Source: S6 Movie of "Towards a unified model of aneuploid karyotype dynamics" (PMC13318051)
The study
The authors use diploid budding yeast (Saccharomyces cerevisiae) to measure how often cells lose or regain whole chromosomes, what this costs them in growth, and how chromosomes behave in mitosis when this happens.

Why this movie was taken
One copy of chromosome 4 carries a galactose-inducible promoter (GAL1p) beside its centromere; galactose switches on transcription, which disables that centromere. A tetO array next to it is bound by TetR-GFP, so the array on each sister chromatid can appear as a spot. Htb2-tdTomato (a histone) marks all chromatin. A dividing cell is filmed, very probably in galactose (the caption does not name the medium). Three panels, unlabelled: left, red, apparently Htb2-tdTomato; middle, cyan, apparently TetR-GFP; right, apparently a merge on a light background with the tetO spots dark. Spinning-disk confocal, maximum projections of z-series with 0.5 µm steps; the methods give one z-series every 3 min. 12 frames; no clock or scale bar is printed. Mother and bud are not labelled.

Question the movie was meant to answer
How do the tetO-marked chromosome 4 loci and the chromatin behave over time as this cell divides?

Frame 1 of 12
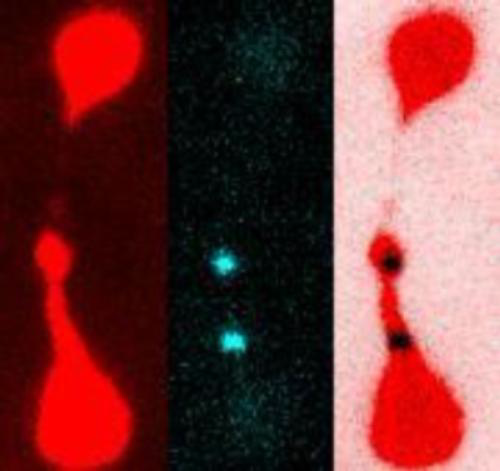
This is a diploid yeast cell in anaphase. Yeast divides its nucleus with the envelope intact, and each centromere normally builds a kinetochore that holds a single microtubule. Once separase cuts cohesin, sister chromatids are drawn to opposite poles while the spindle elongates through the bud neck. Here transcription from GAL1p should prevent one copy of chromosome 4 from building a working kinetochore, so the experiment asks where its two sisters go when the spindle cannot pull them properly.

The cell is already well into anaphase: Htb2-tdTomato shows two large, widely separated chromatin masses, so most chromosomes have segregated. The marked chromosome has not followed. TetR-GFP shows two distinct spots, so sister cohesion is lost at least near this centromere, yet both sisters trail on the same side. One sits where the lower mass tapers, the other in a small chromatin knob at the end of its extension. The knob is probably lagging chromosome 4 chromatin. A very faint histone thread and the upper mass's pointed tip suggest the two masses remain joined by a thin bridge, perhaps stretched chromosome arms. The weak haze of TetR-GFP over both masses is probably unbound protein in the nucleoplasm. Which mass is in the bud, and whether the outer sister will cross, cannot yet be told.

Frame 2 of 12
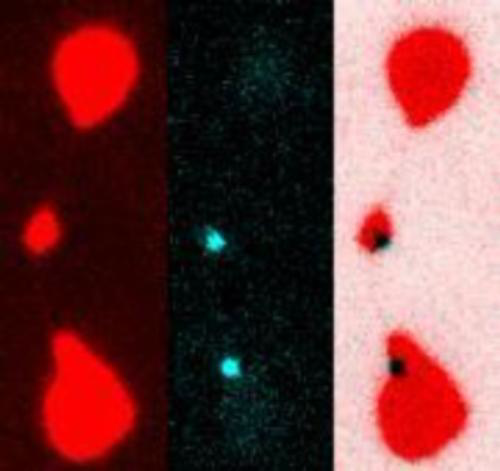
The two chromosome 4 sisters are now parting, about 3 min later if the stated interval applies. The knob has lost its visible chromatin link to the lower mass and become an isolated body carrying one TetR-GFP spot. The other sister's spot has drawn back into the shoulder of the lower mass, and the distance between the spots has grown by about 60%. This supports the reading of the knob as a lagging chromosome 4 chromatid, with its arms probably now freed from whatever held them to the lower mass.

The isolated body narrows toward the upper mass, while its TetR-GFP spot sits on the side facing the lower one, so its arm chromatin probably points up and its centromere region trails. The faint thread above it is no longer distinct, but a thin strand or envelope tube could escape detection. Both main masses are rounder, and their outer edges have come at least 5% closer, as expected if stretched chromatin recoils once connections resolve. The stranded sister has moved slightly toward the upper mass; a weak or late kinetochore attachment could be pulling it, but release of tension could also produce this shift. It has not joined either mass, so its fate remains open.

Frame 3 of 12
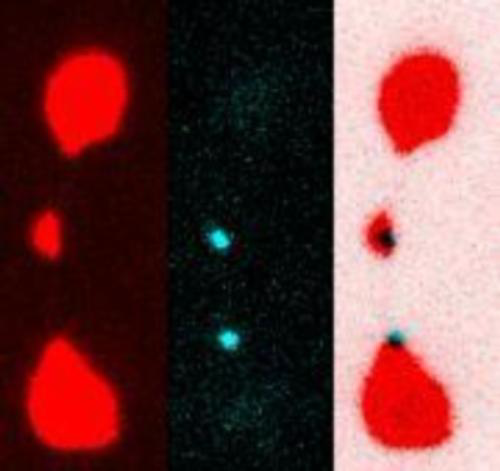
The two main chromatin masses have moved closer together by roughly a tenth, so the spindle is no longer pushing them apart. This would fit spindle breakdown at mitotic exit letting the daughter nuclei spring back, although tilting of the spindle axis in projection could also shorten the distance.

The stranded chromosome 4 sister still sits in its own histone-marked body, and the gap to the upper mass has narrowed mostly because that mass came toward it. This gives no new support for a kinetochore pulling the sister along.

The other sister's TetR-GFP spot has slid from the shoulder of the lower mass to its very tip, shortening the distance between sisters by about a fifth. The previous frame's retreat was therefore not a lasting move poleward. In normal anaphase yeast, centromeres lead toward the spindle poles, so a centromere-linked locus at the trailing tip suggests that this sister is also poorly attached. A residual tether to the stranded body remains possible, but no clear strand is visible.

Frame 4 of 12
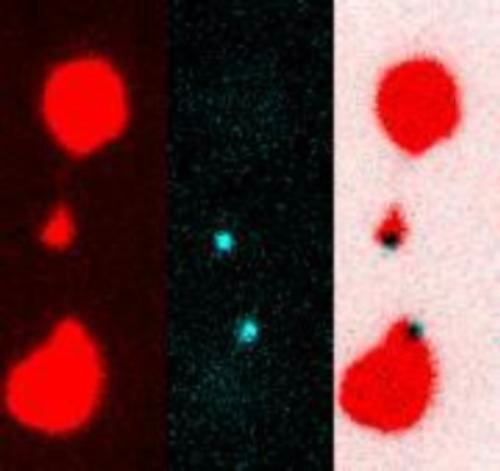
The daughter nuclei are still relaxing toward each other, with the lower chromatin mass moving closer and the distance between them shrinking by a further 8% or so. Continued approach fits spindle breakdown better than ongoing elongation, though tilt could contribute.

The stranded chromosome 4 sister keeps the arrangement it has had since it became isolated: its histone-marked body narrows toward the upper mass, while its TetR-GFP spot lies on the side facing the lower one, now at that very end. A kinetochore pulling it upward should bring the centromere-linked locus to the front. Instead the arm chromatin seems to lead and the centromere region trails, which argues against active pulling toward the upper pole. Faint histone signal now fills part of the gap between the taper and the upper mass, so a thin arm or narrow nuclear bridge may still connect them. If so, the earlier loss of the thread was a loss of visibility rather than proof of separation.

The other sister remains beside the protruding tip of the lower mass, now on its flank, and the sisters are about 8% closer. It has not been drawn into the body of that nucleus, so both sisters still behave as if poorly attached.

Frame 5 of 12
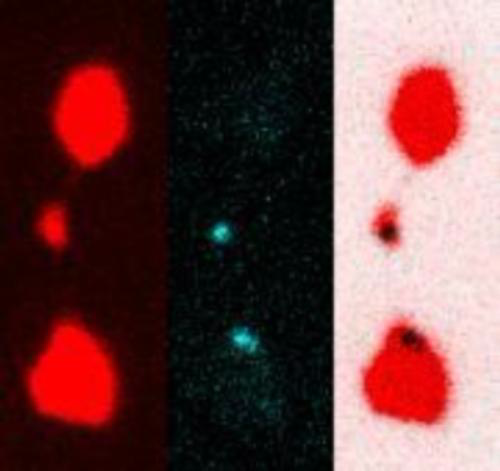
The lower chromosome 4 sister is now being taken into its daughter nucleus, at least in projection, while the other sister stays outside both. Its TetR-GFP spot has moved from the flank of the protruding tip to overlie the lower chromatin. The distance between the sisters has grown by almost a fifth, with the two spots moving apart by about equal amounts. A late microtubule capture could draw the lower one in, but so could the chromatin relaxing after anaphase; the spot may also lie above or below the chromatin. The spot looks elongated, probably from movement during the z-series or a slightly stretched array.

The stranded body is still elongated along the division axis. Its TetR-GFP spot has shifted closer to the body's middle but stays on the half facing the lower nucleus, so there is still no sign of a centromere led upward. A faint histone thread now joins the gap between this body and the upper mass more distinctly than in any earlier frame, which supports a thin remaining link; stretched chromosome arms are the likely content. The two main masses come about 5% closer, continuing their relaxation, and the gap above the stranded body narrows mainly because the upper mass approaches it.

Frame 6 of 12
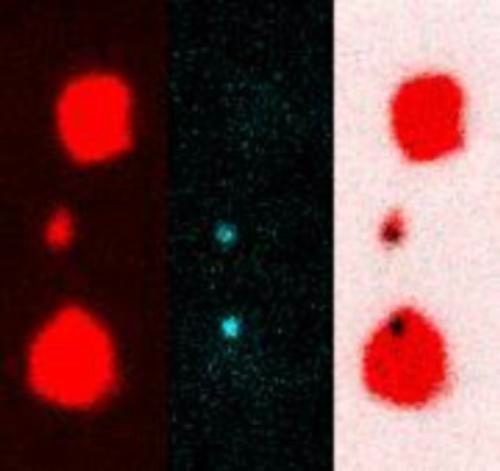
The thin link between the stranded chromosome 4 sister and the upper nucleus can no longer be seen, although the gap it spanned is almost unchanged, and the stranded body has begun to shorten. Release of the link followed by recoil of stretched arms would produce both. The body's histone and TetR-GFP signals have also dimmed more than the general fading, so a focal shift may contribute and could hide a thin strand; loss of DNA or of the array is less likely. The body itself has barely moved and remains separate from both nuclei.

The lower daughter nucleus is rounding up with its chromosome 4 sister still apparently inside. The protruding tip has been absorbed into a smoother mass, and the TetR-GFP spot, compact again, overlies chromatin as before, though it has crossed to the other side of the axis. It still lies toward the edge facing the other nucleus. This fits passive inclusion as the nucleus relaxes better than a pull toward the far pole. The sisters are about 15% closer, undoing the last increase, so that increase was not steady poleward transport. The main masses have approached by roughly another 8%, mostly through movement of the lower one.

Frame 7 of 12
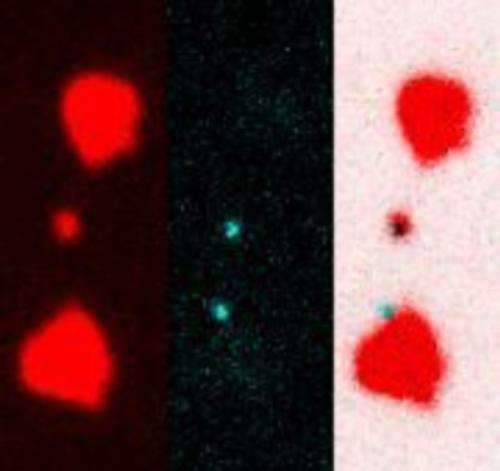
The lower chromosome 4 sister is not settled inside its daughter nucleus. Its TetR-GFP spot now sits at the edge of the lower chromatin, partly beyond it, beside a renewed taper facing the other nucleus. Its earlier inclusion was therefore either temporary or only overlap in projection. This chromatid still appears free to wander rather than held near a pole, as expected with a weak or absent kinetochore attachment. Motion between the two colour exposures could exaggerate the offset.

The sisters are about 10% closer, mostly because the lower locus shifted back toward the stranded one. The stranded body has shortened by about a fifth and is now nearly round, while the main nuclei keep their size once fading of the histone signal is allowed for. This fits stretched arms recoiling after losing their link to the upper nucleus, and no thread to either nucleus is clear. Its TetR-GFP spot has brightened again, favouring a focal change over array loss in frame 6.

The main masses have stopped approaching, so their relaxation has paused or ended. Both have become more angular, probably through nuclear rotation or deformation, and the stranded sister has come only slightly closer to the upper nucleus.

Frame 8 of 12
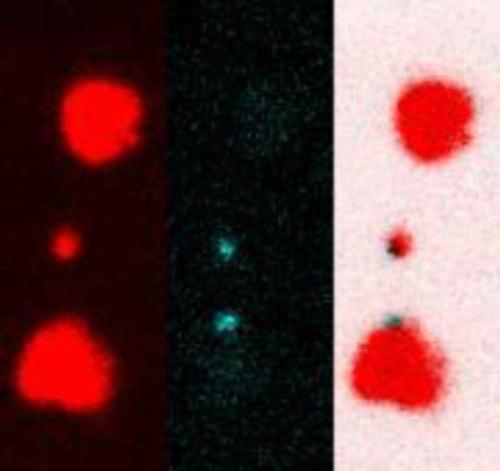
The stranded chromosome 4 sister has reversed its slow drift and moved back toward the lower daughter nucleus, by about a quarter of a nuclear width. The gap to the upper chromatin grew by roughly 40%, while the main masses stayed about equally far apart, so this body moved on its own rather than being carried by a nucleus. Losing its link to the upper nucleus may have freed it; a late attachment to the lower pole, a hidden tether, or free wandering could each explain the direction. Its TetR-GFP spot lies off-centre, partly toward the lower nucleus, but it was on that side before the body moved this way, so that is weak evidence for a centromere-led pull.

The lower sister still sits at the chromatin rim facing its partner. It moved inward as the taper beneath it shortened, which fits an association with that nucleus's edge rather than a separate poleward pull. The sisters are about 13% closer, yet no histone-marked strand joins them. The upper nucleus has rounded up, as expected of relaxing chromatin.

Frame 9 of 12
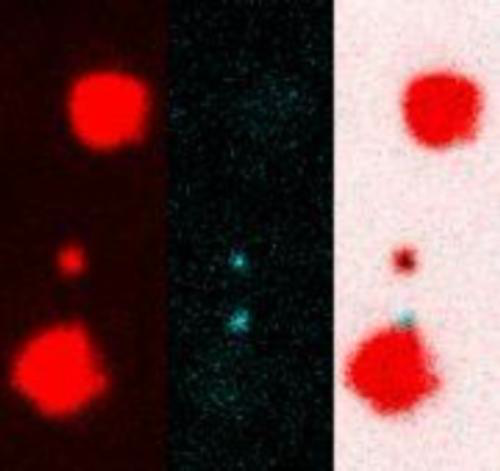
The stranded chromosome 4 sister has moved toward the lower daughter nucleus for a second interval, making this look less like free wandering. It steps about three quarters of the width of its histone-marked body and ends about a tenth closer to that nucleus, even though the nucleus shifted slightly away. Late microtubule capture from the lower pole or a hidden tether could bring it back. Its TetR-GFP spot now lies near the centre of the body, so frame 8's hint of a leading centromere has not held up.

The lower sister's locus has slid sideways along the rim, by about half the width of the stranded body, to sit at or just beyond a renewed corner of chromatin that points toward its partner. It has made no move toward the pole. The sisters are about 17% closer. This fits a link between them, but no clear histone-marked strand is visible.

The main masses are about 6% farther apart, mostly because the upper one moved away, reversing some of their earlier approach. Renewed spindle elongation seems unlikely this late; cytoplasmic microtubules repositioning the nuclei, or reduced tilt of the axis, would probably suffice.

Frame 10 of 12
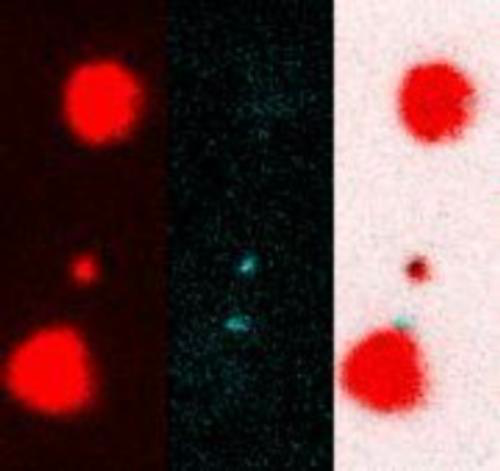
The stranded chromosome 4 sister's return has slowed along the division axis. Its histone-marked body moved by about two thirds of its own width, but more sideways than toward the lower nucleus, and it is only a few percent closer to that nucleus's centre. A steady pull from the lower pole should have carried it farther along the axis; wandering, perhaps limited by a hidden tether, fits at least as well as directed movement.

The sisters' separation is nearly unchanged, so their approach has stalled. The lower locus has hardly moved and still sits at or just outside the rim of the visible chromatin, although the corner beneath it has blunted. Its DNA probably loops out in a fibre too thin for Htb2-tdTomato to show, rather than being drawn inward by a kinetochore. Both spots look stretched, most simply from motion during the z-series.

The upper nucleus has shifted slightly farther away, leaving the stranded chromatid still outside both nuclei's main chromatin.

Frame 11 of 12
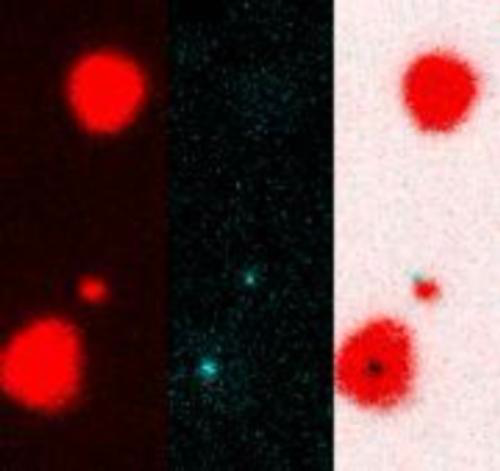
The lower chromosome 4 sister has abruptly gone deep into its daughter nucleus's territory. Its TetR-GFP spot moved from just outside the chromatin rim to near the middle of the mass, its largest step so far, and is compact and bright. Late microtubule capture could produce such a fast inward move, but so could a loose loop retracting, and in projection the spot may lie above or below the chromatin. The inclusion seen around frame 6 did not last, so this one needs to persist.

The sisters are about 70% farther apart, which argues against a short link between their centromere regions. Yet the stranded body resumed its return, ending about 15% closer to the lower nucleus, mostly through its own movement and partly because that nucleus shifted toward it. Its TetR-GFP spot lies on the far side, with histone-marked chromatin nearer that nucleus. A centromere-led pull should put the spot in front; a tether through the arms fits better, though movement between colour exposures could also separate them.

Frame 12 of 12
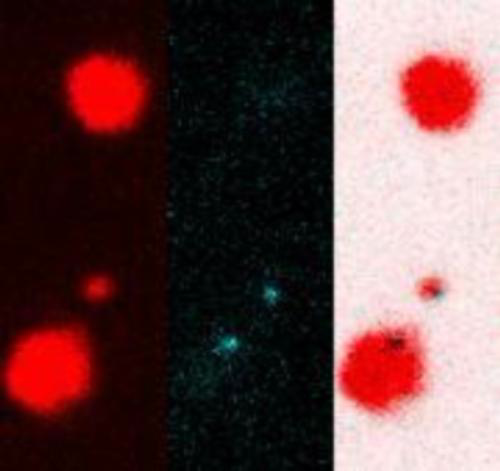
The lower chromosome 4 sister has not stayed deep in its nucleus: its TetR-GFP spot has come about halfway back toward the edge facing its partner, though it still overlies chromatin, about as far inside as in frame 6. This reversal weakens the late-capture reading in frame 11; a mobile locus, or one shifting in depth within the projection, fits better. The sisters are about a third closer, somewhat more through this return than through movement of the stranded sister's spot.

The stranded sister's histone-marked body has barely moved and is slightly farther from the lower nucleus. Its TetR-GFP spot has switched to the body's other side, so frame 11's orientation was weak evidence for an arm tether. Its dimmer histone signal is probably a focal change.

The main nuclei keep their spacing. After roughly 33 min at the stated interval, one sister remains outside both main chromatin masses, nearer the lower. If it joins that nucleus, that daughter would gain a chromosome 4 and the other lose one, but the movie ends before showing this.

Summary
Yeast segregates chromosomes when each sister centromere holds a microtubule from an opposite pole. Here galactose-driven transcription should disable one chromosome 4 centromere. At 0 min (frame 1), the cell is already in anaphase: most chromatin has separated, but both marked sisters trail on the lower side. By about 3 min, one sister occupies its own histone-marked body, with no visible strand to the lower mass. Faint histone signal links this body to the upper mass, most clearly at about 12 min (frame 5); it is then lost to view as the body shortens and rounds (frames 6–7). From about 3 to 18 min, the main masses approach by about a quarter, consistent with spindle breakdown and relaxation, although tilt could contribute. They later move partly apart again. The stranded body stays between them, then drifts toward the lower nucleus from about 21 to 30 min (frames 8–11). The lower sister wanders between that nucleus's inner edge and positions overlying its chromatin (about 12–15 and 30–33 min). At 33 min, the stranded sister remains outside both main masses. This behaviour fits weak or absent attachment, but microtubules and kinetochores were not visible.

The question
Partly answered. Bulk chromatin separates into two masses, while the chromosome 4 sisters lag and separate from each other without going to opposite nuclei. Frames 1 and 2 show the lag and isolation of one sister; frames 4–7 show it between the masses; frames 8–12 show it returning unevenly toward the lower nucleus. The other sister stays with the lower nucleus, mostly near its inner edge. In earlier work, loci beside a galactose-inactivated centromere 3 also often lagged, commonly in the mother near the bud neck (PMC4851351). Both ending on one side would predict gain of a chromosome 4 there and loss in the other daughter, but final inclusion is not seen. Metaphase and the unmodified homologue are not shown. The paper's glucose movie (S1), with a tubulin marker, shows the two loci going to opposite ends of the spindle, but a histone-marked control is missing, so the cause in this cell rests on the design.

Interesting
First, the stranded chromatin shortens from an elongated body (frame 5) to a small round one (frame 7), just as its thread to the upper nucleus disappears. Fading of the histone signal makes the body look smaller throughout, but does not explain this step. Stretched arms probably recoiled; in normal yeast anaphase such recoil needs condensin (PMC2938479). The body could lie in a micronucleus-like compartment or in a thin nuclear bridge; I am unsure which. A nuclear pore or envelope marker would tell them apart.

Second, this body turns back toward the lower nucleus only after the thread is lost, while the main masses do not close up (frames 7–11). The net movement is clear, its cause is not: late capture, a chromatin tether or wandering are possible. Labelled tubulin and kinetochores, nocodazole after anaphase, and faster imaging could separate these.

Third, the lower sister's locus usually faces its partner, whereas yeast centromeres normally stay clustered near the spindle pole body, which needs microtubules and working kinetochores (PMC4086815). This suggests poor anchoring, with moderate confidence given projection. Imaging Spc42 in 3D, then washing out galactose with glucose, would test whether restored centromere function brings the locus to the pole.

